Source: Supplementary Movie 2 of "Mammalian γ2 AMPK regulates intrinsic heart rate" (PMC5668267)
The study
The authors study AMPK, a kinase that senses cellular energy, and its γ2 subunit in the heart's pacemaker (sinoatrial) cells, using mutant mice, isolated cells and cultured pacemaker cell aggregates.

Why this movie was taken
It belongs to a drug test on induced sinoatrial bodies (iSABs), spontaneously contracting aggregates made largely of pacemaker cells, derived from mouse pluripotent stem cells by programming with the transcription factor TBX3 and antibiotic selection. The drug is compound 991 (100 µM), a small molecule that activates AMPK directly by binding its β subunit. The same iSAB is shown in three panels: before treatment (top left), at 48 h of treatment (top right) and after washout of the drug (bottom centre). A beating rate in bpm is printed for each panel. The images are greyscale; no fluorescent marker is mentioned, and they look like transmitted light. Frame interval, playback speed and washout duration are not stated. Scale bar 50 µm in each panel.

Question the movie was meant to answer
Does compound 991 affect the spontaneous beating of an iSAB, and how does the aggregate beat after the drug is washed out?

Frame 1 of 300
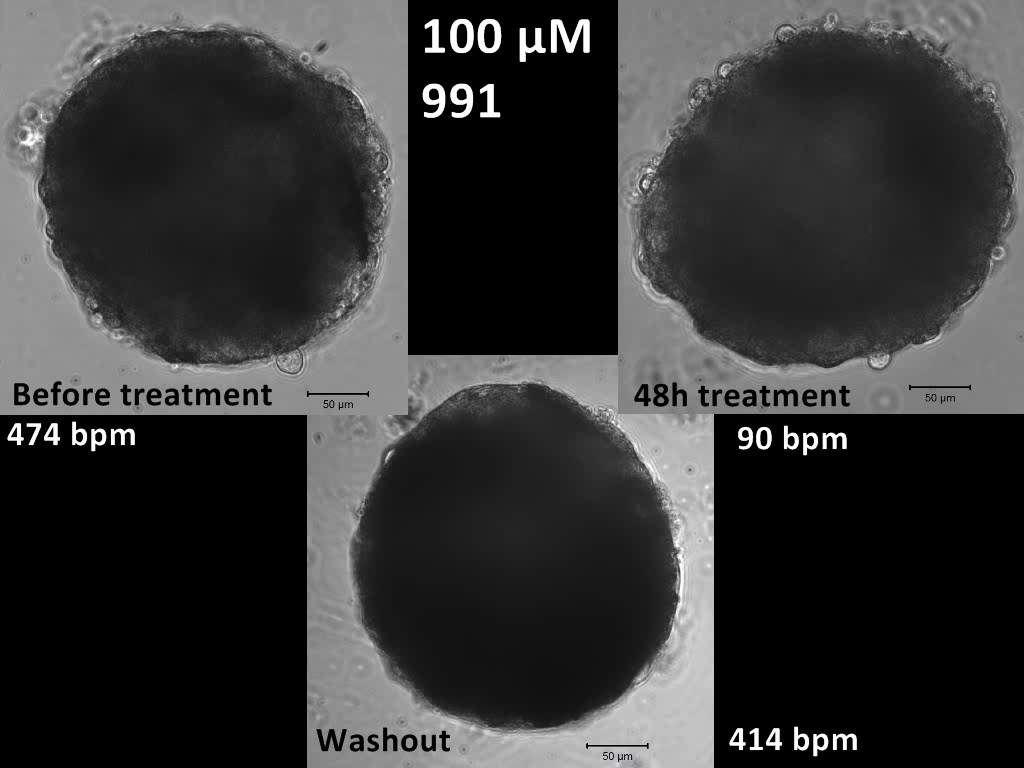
The iSAB is a miniature pacemaker: a compact ball of sinoatrial-like cells, about 280 µm across, so thick that little light passes through its core and individual cells can be made out only at the rim. In native sinoatrial cells, the HCN "funny" current and rhythmic calcium release from the sarcoplasmic reticulum, which drives inward sodium-calcium exchange current, depolarise the membrane between beats until calcium channels fire. Gap junctions let neighbours entrain one another, so an aggregate can contract as a unit without nerves or hormones. Both pacemaking and contraction use ATP, and AMPK senses the energy supply. Compound 991 switches AMPK on directly, without an energy shortage, so the test asks whether the kinase itself can set the rate, probably by acting on the ionic or calcium machinery.

The printed rates give 474 bpm before treatment, 90 bpm at 48 h and 414 bpm after washout, but a single frame cannot show beating. It does show a cohesive aggregate of similar size in all three conditions, with a few rounded cells at its edge and no gross disintegration under drug. That argues against wholesale cell loss as the cause of slowing, though subtler toxicity, or an off-target effect at 100 µM, remains possible.

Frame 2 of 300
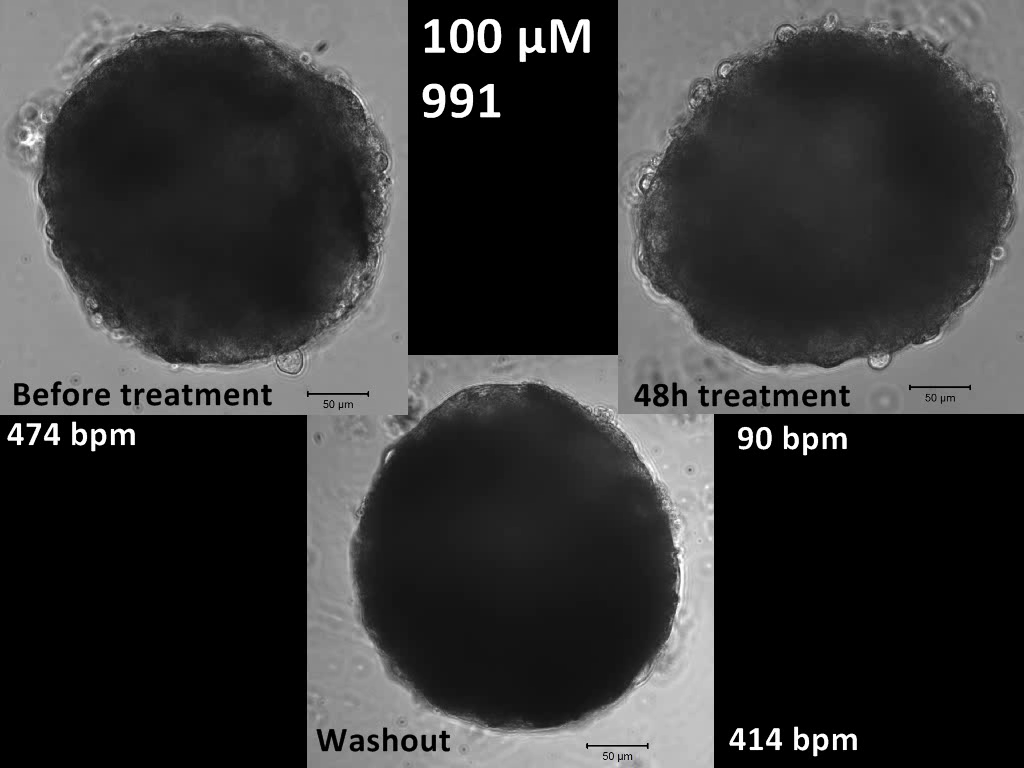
The iSAB shows no contraction in any of the three conditions over this single step, but the pacemaker has not been tested: the second frame is practically a repeat of the first image, so no physiological time has been shown passing. Stillness here cannot be read as diastole, the rest between beats, or as silence.

At the printed rates, one full cycle would last about 127 ms before treatment, 667 ms at 48 h and 145 ms after washout. Most of the added time under 991 would be expected between twitches, while the membrane drifts back toward threshold, because cardiac contractions themselves are brief. Transmitted light can show that interval only as an absence of movement. This pair of frames neither supports nor weakens the idea that AMPK activation slows the rhythm.

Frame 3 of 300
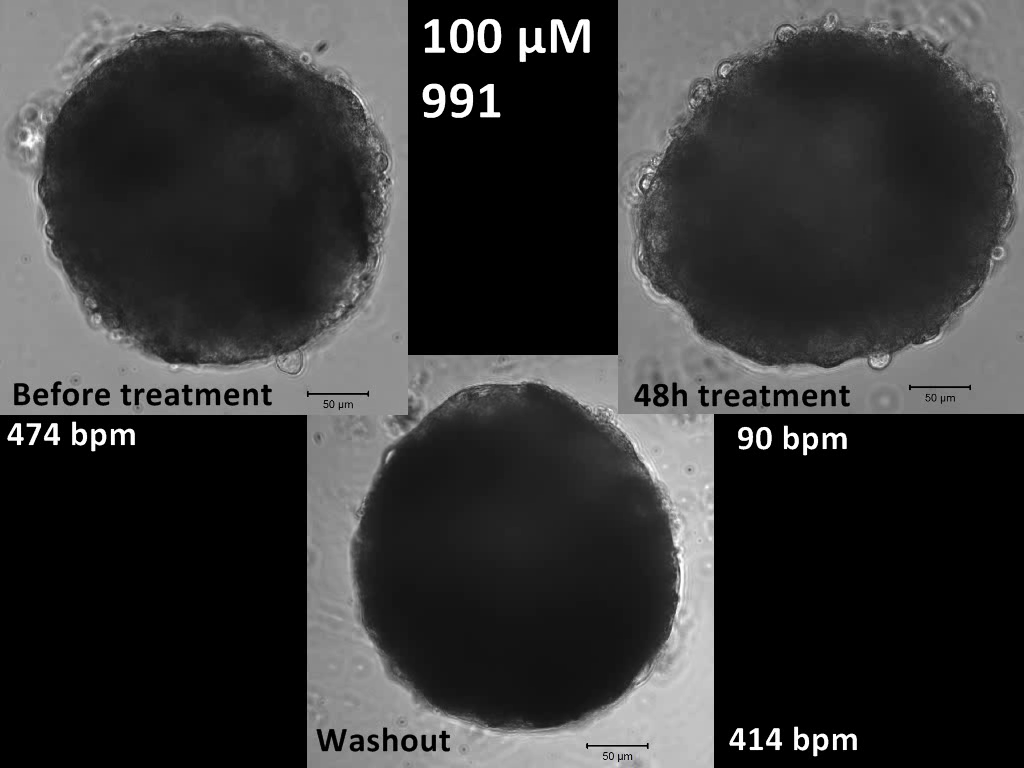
The untreated and washout aggregates are both contracting, while the iSAB under 991 stays at rest. Before treatment, neighbouring stretches of the rim move together by up to about 0.7 µm and carry the attached rounded cell with them; after washout the rim shifts by up to about 0.5 µm. The treated rim moves less than 0.05 µm, so the movement in the other two is well above flicker.

Calcium released after the action potential is probably engaging the myofilaments and tugging on the rim. Neighbouring cells move as a group, as expected if gap junctions spread excitation through the ball. Native sinoatrial cells have sparse, poorly ordered sarcomeres, so a shallow twitch does not mean a weak electrical rhythm. Stillness under 991 fits a slower pacemaker whose next beat has not yet come, but one step cannot separate that from weak contraction.

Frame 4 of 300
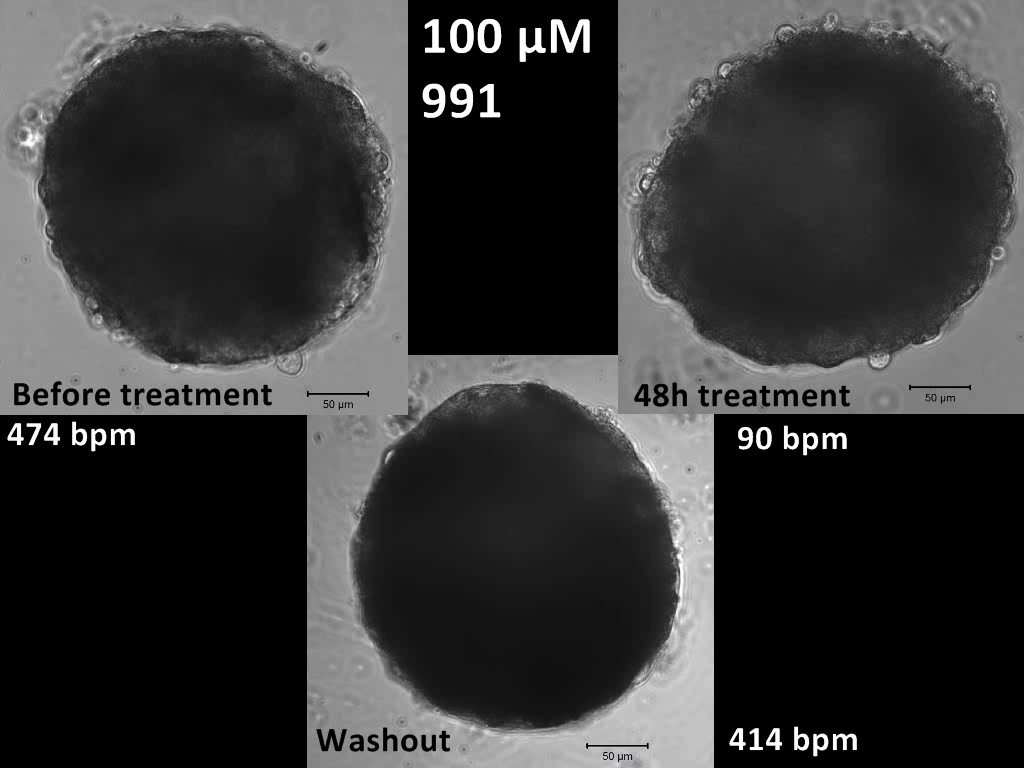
The untreated and washout aggregates are still mid-beat, and their rims are probably relaxing. The rim moves again by about 0.4 to 0.5 µm in each, yet has not come back to its starting place, so the peak of shortening most likely fell between these two images. Under 991 the iSAB remains at rest, with no measurable movement.

Relaxation this fast needs calcium to leave the cytosol quickly. In beating heart cells, SERCA pumps it back into the sarcoplasmic reticulum and sodium-calcium exchange exports the rest, while elastic elements restore length. The exchanger's inward current also helps begin the next depolarisation, so calcium clearance serves both relaxation and the clock. The two fast-labelled aggregates have now moved through most of a cycle while the slow-labelled one has not begun, which is the first behaviour in these frames that agrees with the printed rates.

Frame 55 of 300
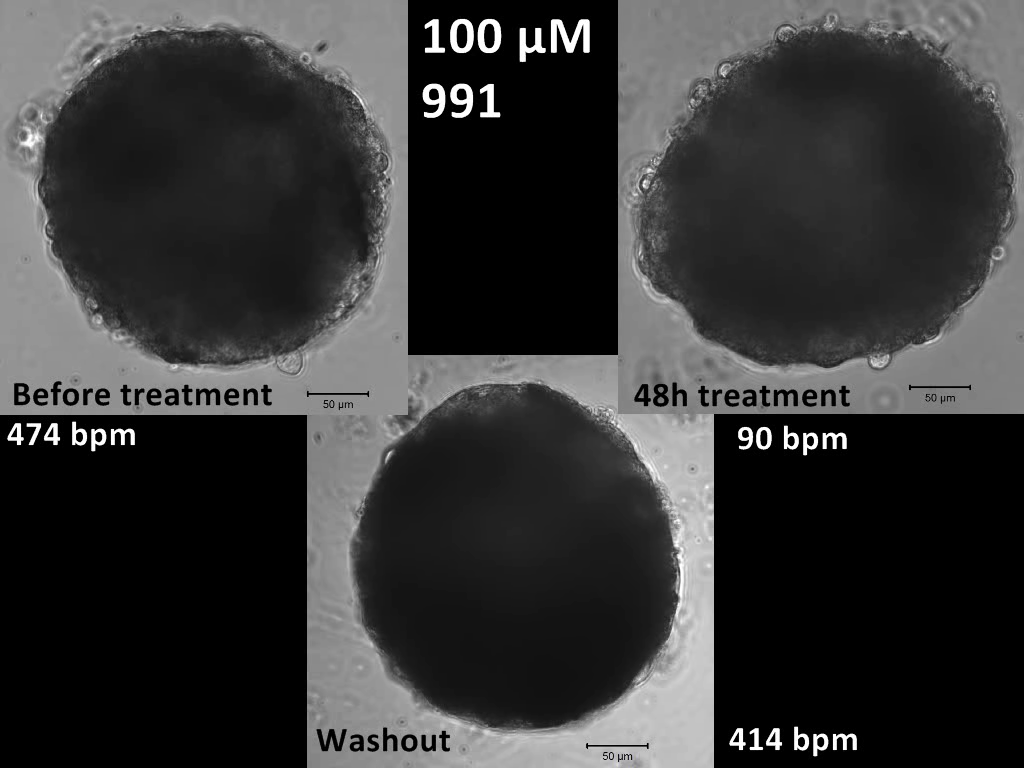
The iSAB under 991 now shows its own beats: three discrete twitches, near frames 14, 33 and 52, about 19 frames apart. Each moves much of the rim by about a micrometre and is over in three to five frames; between them the rim is motionless. Over the same interval the untreated rim cycles about 14 times and the washout rim about 12, with hardly any pause. The treated aggregate therefore contracts clearly but much less often.

The long quiet gap suggests that 991 mainly delays the next beat. Slower diastolic depolarisation, from weaker funny current, weaker calcium cycling or both, would do this, though voltage is not recorded. Every aggregate comes back close to its starting position after many beats, with no lasting shortening, swelling or cell loss, so calcium clearance probably keeps pace and there is no sign of contracture. A slowed but working pacemaker fits better than failing tissue.

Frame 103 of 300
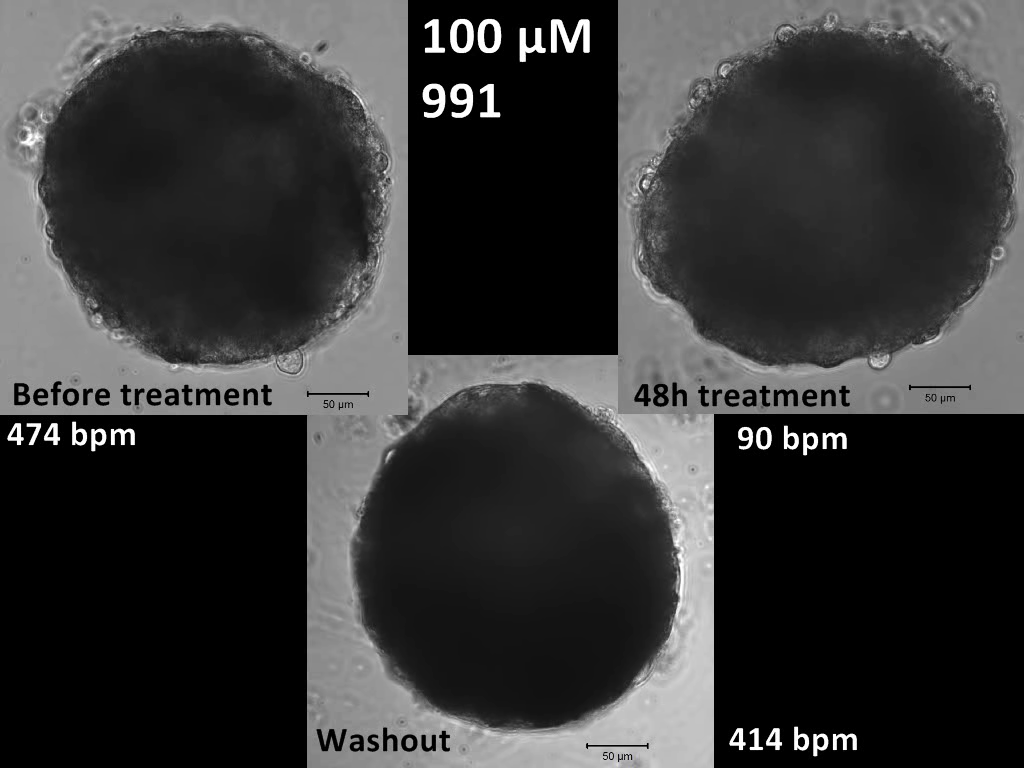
The iSAB under 991 has beaten twice more, near frames 71 and 90, and is again at rest. Its movement occupies roughly a fifth of the cycle. Taking the printed 90 bpm, that is about 0.15 s of contraction and relaxation followed by about half a second of stillness. The untreated rim, with about 13 cycles in this interval, has just relaxed from a beat: between the last two frames it moves by about 0.7 µm over much of its length and up to about 1.4 µm, carrying the rounded cell back. The washout aggregate completes about 11 cycles.

Untreated movement fills about 70% of its short cycle, or roughly 90 ms at the printed rate. Treated contraction is therefore at most moderately longer, while the pause grows from a few tens of milliseconds to about half a second. The treated twitch is also no shallower than the untreated one, so weak contraction does not explain the stillness. Lengthening of the interval between beats is the change that matters, as expected if AMPK acts on pacemaking more than on the myofilaments.

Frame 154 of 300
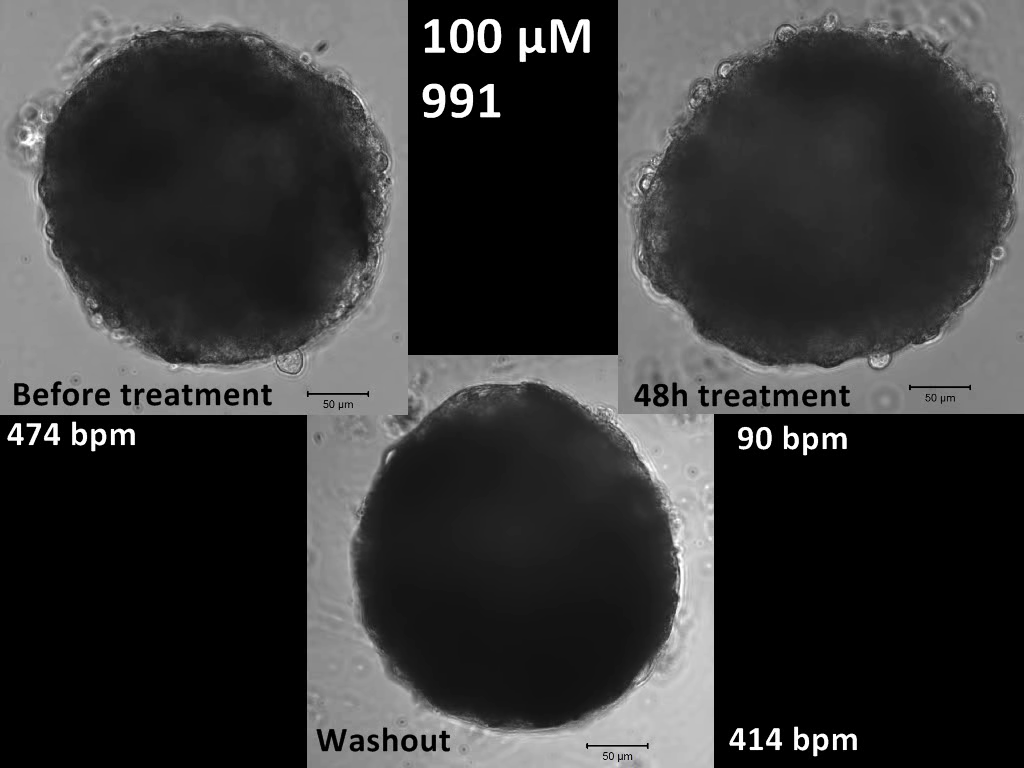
All three aggregates keep a steady beat. The iSAB under 991 twitches three times, near frames 109, 127 and 146, while the untreated rim cycles about 14 times and the washout rim about 12. The untreated aggregate has again just relaxed from a beat, its rim shifting by up to about 1.2 µm, and all three return to the same resting form without lasting shortening or cell loss.

One beat takes about 3.65 frames before treatment, 18.9 under 991 and 4.2 after washout. Combined with the printed rates, each panel implies nearly the same playback, about 28 to 29 frames per second, so the relative rates seen in the tissue agree with the labels. The fast beats are covered by only two or three distinct images each, so their absolute rate still leans on the printed values.

The treated intervals vary by only about half a frame, close to the sampling limit. A regular slow rhythm fits a slowed clock better than a fast clock whose beats fail at random, although a fixed-ratio block cannot be excluded.

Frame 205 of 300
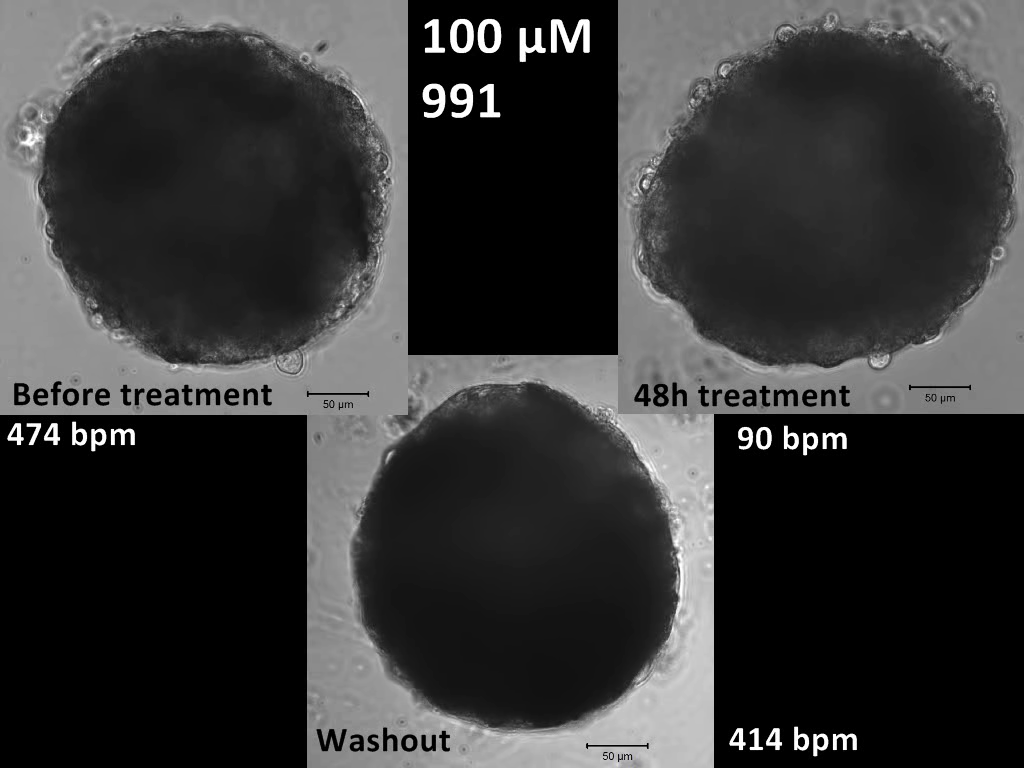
The iSAB under 991 beats three more times, near frames 166, 184 and 203, and is now settling from the last of these. The untreated rim has also just relaxed, shifting by up to about 1.1 µm, and the washout rim continues its fast, shallower cycle, about 12 times in this interval. The pacemaker is therefore suppressed rather than destroyed, and the fast rhythm is present again after washout.

Forty-eight hours is long enough for AMPK to change the number of ion channels as well as their phosphorylation. In mouse sinoatrial and HEK cells, activating AMPK with another drug, AICAR, for hours lowers funny current without changing its voltage dependence; in the HEK cells, HCN4 messenger RNA also stays level, so fewer channels at the membrane is a likely cause (PMC12880560). That would lengthen the pause and could reverse as channels return to the surface. Whether it happens here is a guess: no current is measured, the time course of washout is unknown, and a reversible off-target effect of 991 at 100 µM would look the same.

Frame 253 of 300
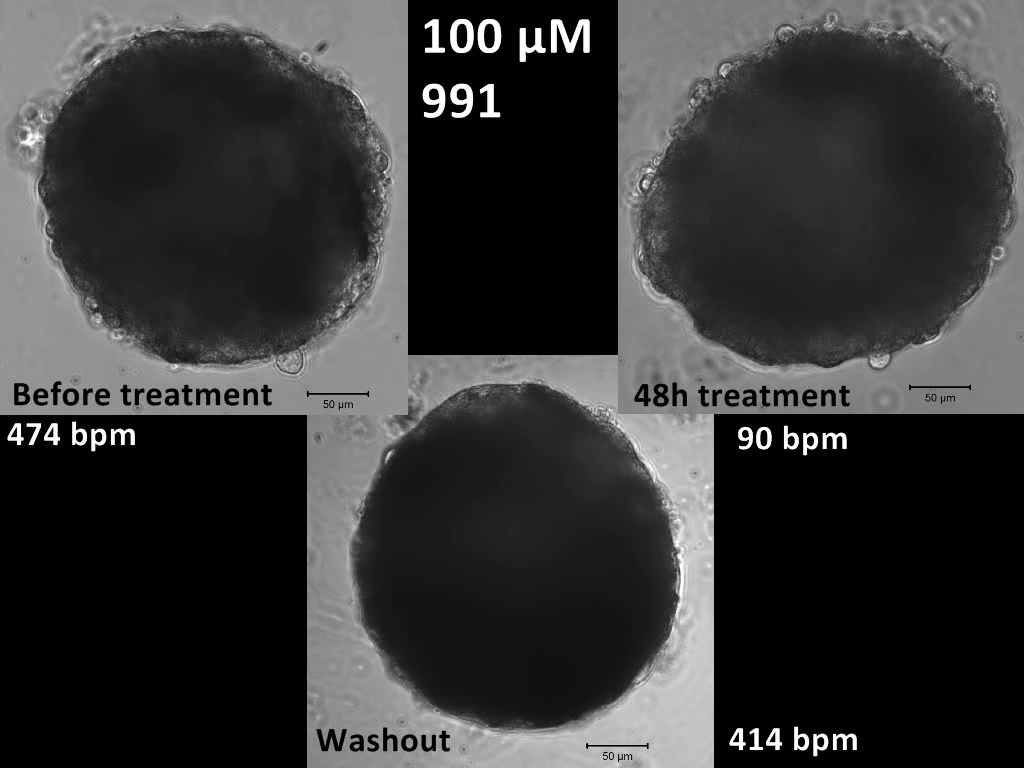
All three aggregates keep beating at steady rates, and the untreated iSAB relaxes from another contraction as this interval ends: its rim shifts by about 0.7 µm over much of its length and up to about 1.5 µm, and the rounded cell moves with it. About 13 untreated cycles and 11 washout cycles pass, against two under 991, near frames 221 and 241. The treated aggregate is again in its long pause.

During a beat, parts of the rim pull inward while others slide sideways or bulge outward, so the ball shears instead of shrinking evenly. Cells that contract in different directions inside a nearly incompressible aggregate would do this, and it helps explain why the outline barely changes. Neighbouring cells still move together, as expected from electrical and mechanical coupling.

Each aggregate returns to its resting form without accumulating tension. Calcium clearance and the energy supply therefore probably keep pace even at the fast rates, but stable form cannot show whether AMPK acts through the funny current, calcium cycling or both.

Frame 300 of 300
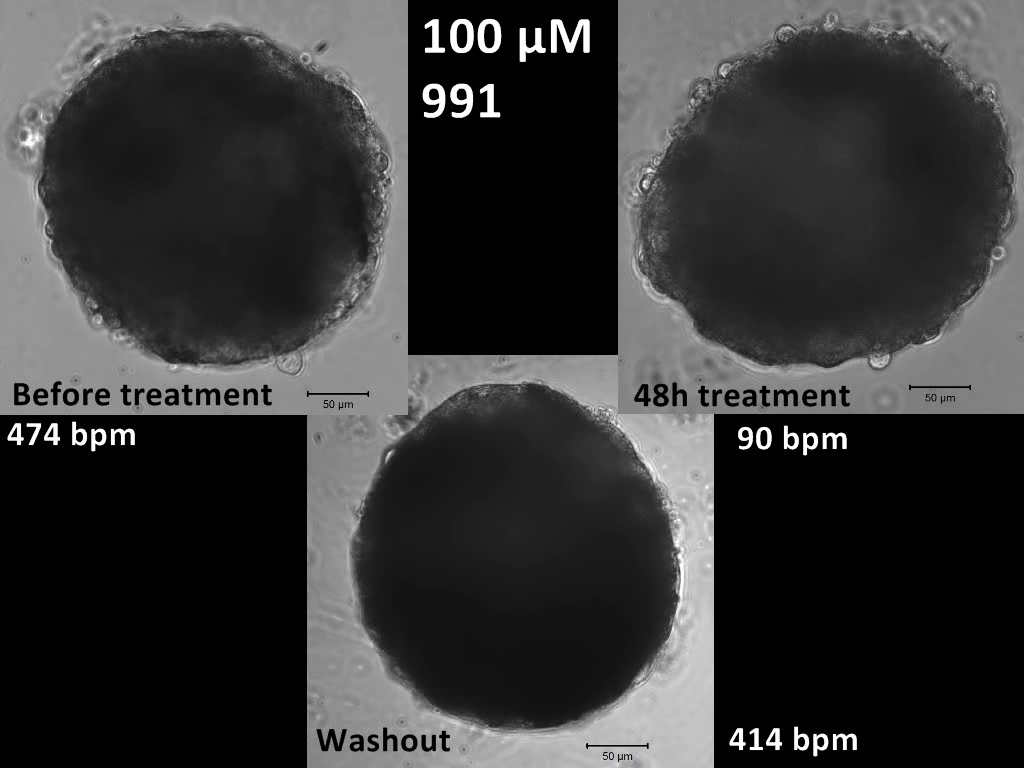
The iSAB under 991 ends the recording as it relaxes from a twitch that peaked near frame 298, its rim moving back by about half a micrometre in the last step. That is its third beat of this interval, after those near frames 260 and 279; the untreated rim has cycled about 13 times and the washout rim about 11. The washout aggregate is close to rest at the final frame.

Over the whole recording, the rims make about 82 beats before treatment, 16 under 991 and 71 after washout. The treated rate is thus about 19% of the starting rate and the washout rate about 87%, in agreement with the printed fall of 81% and recovery to 87%. Recovery on that scale argues against permanent pacemaker loss or steady decline in culture. Most of the extra cycle time is mechanical rest, which probably reflects slower diastolic depolarisation if AMPK weakens the funny current, calcium cycling or both; neither was measured here. The missing 13% could be incomplete reversal or ordinary drift in rate. Linking the slowing specifically to AMPK would need vehicle-treated and AMPK-deficient aggregates.

